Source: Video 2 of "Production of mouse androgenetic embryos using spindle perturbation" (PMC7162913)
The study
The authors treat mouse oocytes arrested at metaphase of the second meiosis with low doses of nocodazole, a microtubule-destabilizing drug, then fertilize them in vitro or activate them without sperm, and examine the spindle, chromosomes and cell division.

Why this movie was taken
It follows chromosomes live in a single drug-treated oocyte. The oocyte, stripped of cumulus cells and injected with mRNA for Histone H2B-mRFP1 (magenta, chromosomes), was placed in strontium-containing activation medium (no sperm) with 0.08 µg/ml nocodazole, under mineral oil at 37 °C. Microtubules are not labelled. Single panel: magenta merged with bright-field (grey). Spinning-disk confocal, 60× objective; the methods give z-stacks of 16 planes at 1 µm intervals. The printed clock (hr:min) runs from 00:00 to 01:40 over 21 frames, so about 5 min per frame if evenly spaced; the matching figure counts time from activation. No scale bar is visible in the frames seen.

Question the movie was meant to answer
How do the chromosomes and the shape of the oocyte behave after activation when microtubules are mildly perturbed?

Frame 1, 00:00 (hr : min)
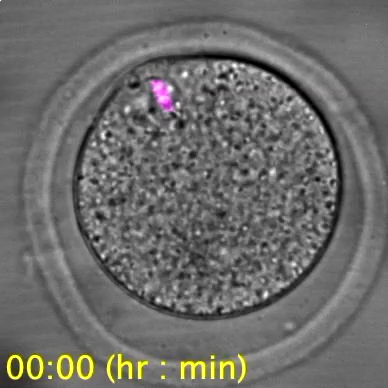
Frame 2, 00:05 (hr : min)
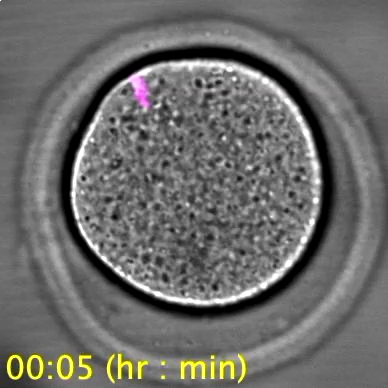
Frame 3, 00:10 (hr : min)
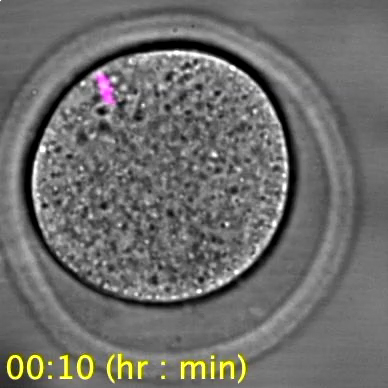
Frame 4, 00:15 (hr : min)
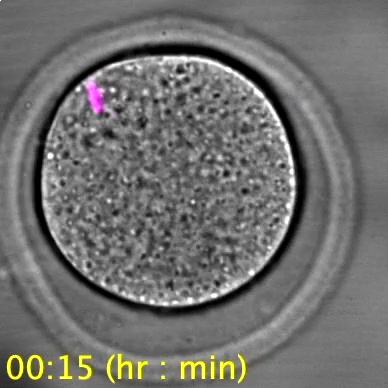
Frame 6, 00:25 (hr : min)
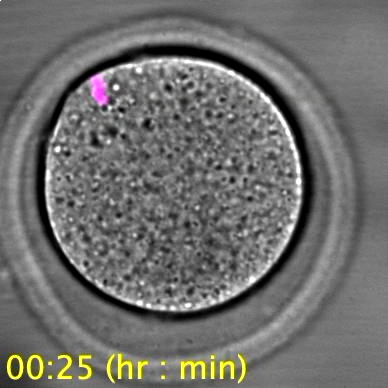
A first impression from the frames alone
The plate may make almost a half turn in one constant sense, ending close to its starting orientation. Seen: the bar is roughly radial at 00:00-00:25, near vertical in the image at 00:30-00:35, rounded at 00:45-00:55, almost tangential at 01:10 and almost radial again at 01:40. By eye, each readable step has the same sense, and the total is well over 90 degrees in the image if the turn continued through the rounded stage. The early part follows the turning egg, but the part after 01:10 is opposite in sense to the small shift of the chromosome site around the egg, so egg rolling cannot explain it. Known: the meiosis II spindle normally turns about a quarter turn. Inference: a sustained torque from cortical flow or an asymmetric closing base may act on a set without proper anchoring, so it overshoots. The notes describe only the final quarter turn.

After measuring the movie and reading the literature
Chromosome bar's half turn is only apparent
In an activated mouse egg with weakened microtubules, the chromosome bar seems to make almost half a turn, but measurements suggest that it first spreads into a new bar roughly at right angles to the old one, and that the small protruding cell holding it then swings round as a whole.

The first reader saw the chromosome bar start radial, round up, lie along the egg surface and end radial, and read this as nearly half a turn in one sense, driven by a sustained torque.

The orientations are real in this one oocyte: 102-116° up to 00:25, 85-87° at 00:30-00:35, ill-defined at 00:45-00:55, 15° at 01:10 and 117° at 01:40. The constant sense is not: the axis moves counter-clockwise by 18-20° at 01:00-01:10, then clockwise by about 78°. No other nocodazole oocyte shows a half turn in one sense (0 of 3).

The middle stage looks like reshaping. The mass shortens along the plate (34 to 20 px) while widening across it (18 to 37 px). Stretching without turning fits frames 8-12 better than turning plus resizing. This must be kept narrow. Across the four nocodazole oocytes it is clear in two (Videos 2, 5), holds only early in Video 6, and fails in Video 1, where a turn of 42-54° fits better. In Video 2 itself the frame 7 and 15 shapes alone would fit a 72° clockwise turn; only the shapes between argue against it. A tilt out of the image plane cannot be excluded from a flat projection.

The likely biology, inferred because microtubules are not labelled, is an abortive anaphase: the plate stands across a spindle lying along the cortex, and the chromosomes spread along that spindle without parting. The re-formed bar is near the normal of the early plate, fixed drug-treated eggs show chromatin elongated along microtubules parallel to the cortex (Fig. 3d), and control Video 3 widens in the same way just before its sets part.

The late swing, 01:10-01:40, is probably not a spindle turning inside the protrusion. The bright-field texture of the polar body turns with the bar, 81° against about 78° in total, with good matching at frames 17-19 and weak matching at the other steps. The egg is nearly still at 01:15-01:30; later frames are undecided. What moves the polar body is untested.

The source prints this oocyte at five times (Fig. 3a), and the passages read do not discuss orientation. The nearest opened papers, PMC8448345 and PMC3179692, describe rotation of the normal spindle with segregating sets. The near-return to the starting angle is therefore best explained, in this oocyte, by a change of long axis followed by a swing of the whole polar body. No torque or overshoot is needed.

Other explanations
1. Continuous half turn under sustained torque (first reader; about 5%). For: clockwise at 00:25-00:35 and 01:10-01:40, and the frame 7 and frame 15 shapes fit a 72° clockwise turn (0.85). Against: counter-clockwise steps at 01:00-01:10, intermediate shapes, and polar-body co-rotation.
2. Rigid out-of-plane tilt of a three-axis body during rounding (about 13%). For: one flat projection cannot exclude it. Against: a disc would keep one full-length axis, but the longest extent fell from about 34 to 27 px.
3. Real in-plane turn counter-clockwise during rounding, then back (about 12%). For: nominal axis 93, 136, 168, 195°; nominal angle rises in 4 of 4 nocodazole oocytes, and in Video 1 a true 42-54° turn fits best. Against: AR dips to 1.2-1.35 in all four; in Video 2 stretch fits better at the crossover. Four of four in one sense is p = 0.125 two-sided and image handedness is unknown.
4. Late spindle rotation inside a still polar body (about 15% for 01:10-01:40). For: four of six texture matches are weak. Against: co-rotation of the polar-body texture.
5. Whole-egg rolling as the cause of the late swing (about 10%). Against for 01:15-01:30: egg turns 2° or less per step while the bar turns about 22°. Undecided for 01:30-01:40.

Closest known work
Nearest opened: PMC8448345 (passages). Same: mouse MII spindle turns from parallel to perpendicular after activation, by furrow ingression against cortical attraction; low nocodazole also used; about 29% of Bi-2536-treated spindles spun around the cell periphery. Differs: segregated clusters, angle between two sets, no single mass followed into a polar body.
PMC3179692 (passages): cap protrusion persists in nocodazole; cap plus midzone furrow rotate the spindle. Differs: no axis of an unsegregated mass found.
PMC7162913 (source, opened): the same oocyte and the spread along the spindle in fixed eggs; no angles.
PMC6168559: abstract only, not opened.
Left as new: only a live description of the axis change, and of a polar body swinging as a whole, in one oocyte. Searches 16, 17, 23, 24, 31, 32, 36 gave no report of a half turn.

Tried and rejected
My earlier claim that axis replacement without turning holds in all other nocodazole oocytes: withdrawn; clear in 2 of 4, partial in 1, against in 1. My earlier claim that the late swing is a spindle quarter turn: dropped, since the polar-body texture turns too. In Video 6 and Video 1 a diagonal as long as the original bar is present at the crossover (28-29 and 28-31 px against 28 px), so the extent test alone does not exclude a turn there. Constant-sense half turn: rejected. Threshold effects: rejected outside frame 11. Shared handedness: not claimed. 3D axes: not possible on a flat merge. Video 4, control: measured for axis only in frames 1-6, not used for the argument.

